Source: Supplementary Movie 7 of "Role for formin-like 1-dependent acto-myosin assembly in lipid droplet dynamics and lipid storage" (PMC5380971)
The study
The authors study lipid droplets, the organelles that store triacylglycerol, in cultured human osteosarcoma cells (U2OS). They ask whether proteins of the actin cytoskeleton, including non-muscle myosin IIa, have a role in how droplets behave and in how much fat is stored.

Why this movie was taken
It is a close view of a small group of neighbouring droplets in a living cell. The cells were given 400 µM oleic acid overnight to load them with fat; no knockdown or inhibitor is stated for this movie. Droplets are stained with LipidTOX deep red, a neutral lipid dye, and shown as bright grey-white on black. There is one panel and one channel, so the cytoskeleton and the rest of the cell are not visible. Imaging is live Airyscan superresolution microscopy, one image every 2 s; the printed clock runs from 0 s to 14 s. Scale bar 1 µm. Arrows, where present, mark droplets the authors wanted viewers to watch.

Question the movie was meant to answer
How do neighbouring lipid droplets behave relative to one another over several seconds, in position, number, size and shape?

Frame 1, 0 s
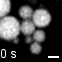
These are lipid droplets, the fat stores of a U2OS cell. Each has a triacylglycerol core, stained here by LipidTOX, enclosed by an unlabelled phospholipid monolayer and its proteins. In cells fed oleic acid, ER enzymes esterify the fatty acid into triacylglycerol, which buds off as droplets. From other work, droplets can then enlarge by local synthesis, by lipid transfer through contacts or by coalescence, and shrink by lipolysis; fission has also been proposed. Surface tension keeps an undisturbed droplet round, while the monolayer resists merging. Motors and the cytoskeleton can move droplets or press them together, and the study asks whether actin and myosin IIa take part, though neither is visible here.

After overnight loading, the cell holds a crowded cluster of mixed sizes: droplets nearly 2 µm wide beside others of about 1 µm and dim ones near 0.5 µm, which may be small or partly out of focus. Most are round, as expected of relaxed oil drops. The central droplet is less regular and almost touches several neighbours, with faint signal in the gaps toward the large droplet beside it and the small one below. That could be close apposition, a lipid connection or merely blur; one frame cannot distinguish them. Tracking position, number and size over the next seconds will test whether these neighbours merge, separate or simply jostle.

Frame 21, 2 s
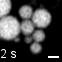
The droplets are jostling in place: over 2 s the cluster keeps the same members in the same arrangement, with no fusion or splitting. The clearest shift is in the small dim droplet beside the largest neighbour, which moves roughly 0.1 µm along that droplet's edge. The central droplet shifts by less than that and looks somewhat rounder, so its earlier irregular outline was not a fixed shape. Such small displacements fit thermal motion in crowded cytoplasm or gentle pushing by the cytoskeleton; a single step cannot separate these.

Faint signal persists between the central droplet and the largest one, while the small droplet below it now looks broader and more diffuse, probably from a slight change in focus. The near contacts therefore have not led to coalescence, consistent with intact monolayers keeping the cores apart, although lipid exchange too slow or too small to alter droplet size would be missed.

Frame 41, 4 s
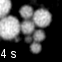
The droplets are still jostling as separate bodies, with no fusion or fission. The upper, central and right-hand droplets each shift by about 0.05 µm in much the same direction, away from the biggest droplet, while that one and the lowest move only 0.02-0.03 µm. Part of this could be slight cell or stage drift. Neighbours moving the same way may also be pushed by shared cytoplasm or cytoskeleton, but steps this small fit thermal motion too.

The central droplet is now nearly round, which suggests its tapered outline was transient, with surface tension keeping the core compact. The gap between it and the large right-hand droplet stays at about 0.14 µm, and the faint signal there has not clearly changed. At that spacing, blur between two close droplets and a thin lipid connection look alike, so the contact's nature is still open. The central droplet lies just as close to the biggest droplet, and faint signal also remains between it and the one above.

The tiny droplet at the edge of its big neighbour now looks dim and smeared. It is probably moving during the scan or tilting out of focus; the big droplet shows no measurable growth, though absorbing so little lipid would hardly change its size.

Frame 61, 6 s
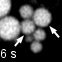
The right-hand part of the cluster is now moving as a loosely coupled group, still without fusion or fission. The two lower droplets and the small dim one shift by about 0.07-0.09 µm toward the large right-hand droplet, which moves the same way by about 0.05 µm; the central droplet hardly moves. The biggest droplet shifts about 0.05 µm in the opposite direction, which argues against stage drift. Neighbours sharing a direction could be held by contacts or a common cytoskeletal mesh, or pushed by cytoplasmic flow; none of these is visible here.

The authors' arrows now mark the central and large right-hand droplets. The pair lies close, with faint signal along the facing edges, but the gap of about 0.14 µm has not narrowed. Both stay round and keep their diameters, about 1.2 and 1.6 µm, so there is no sign of coalescence or measurable lipid transfer.

The tiny droplet at its big neighbour's edge can no longer be followed, because an arrow covers its position, so its apparent loss is not evidence that it was absorbed.

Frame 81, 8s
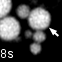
The central droplet and the large right-hand droplet have most likely fused, their triacylglycerol cores pooling into one. Within 2 s the central droplet is gone, while its partner has widened from about 1.6 to 1.9 µm and shifted about 0.27 µm, partly into the vacated space. Their combined volumes predict about 1.8 µm, and the merged droplet carries, within about 2%, the lipid signal the pair had in this plane. Loss of focus would not make the partner grow, and one droplet sliding over the other would hardly leave so round an outline. The authors' two arrows have become one.

The monolayers probably ruptured at the contact, and surface tension then rounded the merged drop, reducing total surface area. No neck is caught, so opening and relaxation both took under 2 s. In HeLa cells, Cidec moves lipid between droplets at about 18 µm³ per hour [PMC9989828], so emptying a donor this small would take about 3 min; this fits coalescence better.

The upper neighbour is displaced about 0.3 µm sideways and dims slightly, perhaps tilting out of focus, the two lower ones move about 0.15 µm away, and the small dim one moves about 0.4 µm into the freed space. The biggest droplet hardly moves, so the rearrangement is local to the merger. Whether actomyosin pressed the pair together is not visible. The tiny droplet beside its big neighbour has reappeared, so it was not absorbed.

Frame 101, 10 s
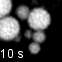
The merged droplet has settled into a stable sphere: it stays about 1.9 µm wide and nearly in place, and the central droplet has not reappeared. This strengthens the case for completed fusion, since a droplet that had only drifted out of focus might have returned and would not explain its partner's lasting gain in size. With the two cores pooled, surface tension keeps the larger drop round, and nothing suggests it is splitting again.

The neighbours now move much less than they did during the fusion. The lowest droplet shifts by about 0.09 µm and the one beside the merged drop's upper edge by about 0.06 µm, back in the range of the earlier jostling, so the rearrangement was probably brief. Neither springs back to its old place, so the new packing persists.

The merged droplet still nearly touches that upper neighbour and the droplet below, with faint signal in the lower gap, yet all keep their sizes. Closeness alone therefore does not trigger immediate fusion; the monolayers probably have to be locally destabilised too.

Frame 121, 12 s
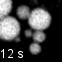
The merged droplet holds as one stable sphere, still about 1.9 µm wide 4 s after the presumed fusion. With no further change in size and no second core re-emerging, coalescence looks complete and lasting on this timescale, as expected for pooled oil under surface tension.

The biggest, upper, merged and lowest droplets all shift the same way by only about 0.03-0.05 µm, so this step could be slight cell or stage drift as easily as cytoplasmic movement. The small dim droplet does not follow them: it moves about 0.08 µm closer to the merged droplet while its own neighbour stays put, so some independent jostling continues. It still lies well clear of the merged droplet, nearly 0.4 µm from edge to edge.

Faint signal is slightly stronger between the two biggest droplets and between the merged droplet and its upper neighbour. All keep their sizes and the upper gap has not narrowed, so focal blur is a likely reason; the earlier fusion shows such contacts cannot be assumed stable.

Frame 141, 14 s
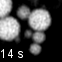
The droplets have returned to quiet jostling, with no further fusion or fission. The merged droplet remains about 1.9 µm wide 6 s after the presumed coalescence and shifts by only about 0.04 µm, so its pooled triacylglycerol shows no sign of separating again. The upper and lowest droplets move by a similar amount in much the same direction, and the droplet below the merged one slides about 0.04 µm toward the small one at its side; these steps fit thermal motion, weak cytoplasmic forces or slight drift.

The tiny droplet at its big neighbour's edge looks dimmer and more smeared. It has faded and returned before, so defocus or motion is more likely than absorption or lipolysis.

The merged droplet still touches its upper neighbour, with faint signal at the contact, yet both keep their sizes. Over 14 s, then, many close contacts persisted and only one pair apparently merged, although the central droplet had been just as close to the biggest droplet. This suggests that fusion needs a rare local failure of the monolayers. Whether actomyosin promotes that failure cannot be judged from lipid staining alone.

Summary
In this U2OS cell, oleic acid has been stored as triacylglycerol in droplets, each enclosed by a monolayer not seen here. From 0 to 6 s, the neighbours jostled by less than 0.1 µm per step, apart from one 0.13 µm step by the tiniest, through thermal motion or weak cytoplasmic forces, and stayed separate despite close contacts. Between 6 and 8 s, the central droplet and its large right-hand neighbour most likely fused. The central droplet, about 1.2 µm wide, disappeared, and the partner shifted toward its place and widened from about 1.6 to 1.9 µm. The monolayers probably failed locally, the oil cores pooled, and surface tension rounded the drop before the next frame. The upper neighbour was displaced about 0.3 µm sideways and dimmed slightly, the two lower ones moved about 0.15 µm away, and the small dim droplet moved into the vacated space. From 8 to 14 s, the product stayed round and did not divide, while the remaining droplets returned to quiet jostling in their new packing. Slow CIDE-mediated lipid transfer fits this abrupt change poorly: at the rate measured for untagged Cidec in HeLa cells [PMC9989828], a donor this small would need about 3 min.

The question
Neighbouring droplets mostly jostle and keep their size and round shape, but one close pair apparently coalesced, lowering the resolved number by one. The movie answers this clearly for position, number and shape. The frames at 0 to 6 s show two separate droplets, with the pair marked at 6 s, the 8 s frame shows one larger, round droplet, and the 10 to 14 s frames show that it persists. The lipid signal of the pair in this plane is conserved within about 2%, as pooling would give. Fusion itself is a strong inference, because no neck was caught and a single plane cannot wholly exclude movement in depth. The movie does not address the cause: actin, myosin IIa and monolayer proteins are unseen, and there is only one event.

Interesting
1. The merged droplet looks slightly larger than volume conservation predicts: diameters of about 1.6 and 1.2 µm should give about 1.8 µm, not 1.9 µm or a little more, an excess of roughly 10-20% in volume. The original pair may have been sectioned off their equators, or a hidden droplet may have joined. Confidence is low, given blur; fast z-stacks would measure true volumes.

2. The small dim droplet moved about 0.45 µm between 4 and 8 s, about 0.4 µm of it with the fusion, and stayed near its new position. It could be tethered to the fusing droplets or carried by inflowing cytoplasm. The movement is clear but its cause is not; imaging ER, actin and droplets together, with and without actin disruption, would test this.

3. Proximity did not pick the pair that fused. The central droplet lay about 0.1 µm from the biggest droplet and 0.11-0.14 µm from the partner it joined, and neither gap narrowed beforehand; the two biggest droplets also stayed in apparent contact for 14 s. Fusion competence may depend on local monolayer composition: in protein-free droplets, monolayer fusion is the slow step and phosphatidylethanolamine lowers its barrier [PMC12692553]. Confidence is moderate that contact alone is insufficient, but low on the reason; tagged perilipins or CIDE proteins could be compared at fusing and stable contacts.

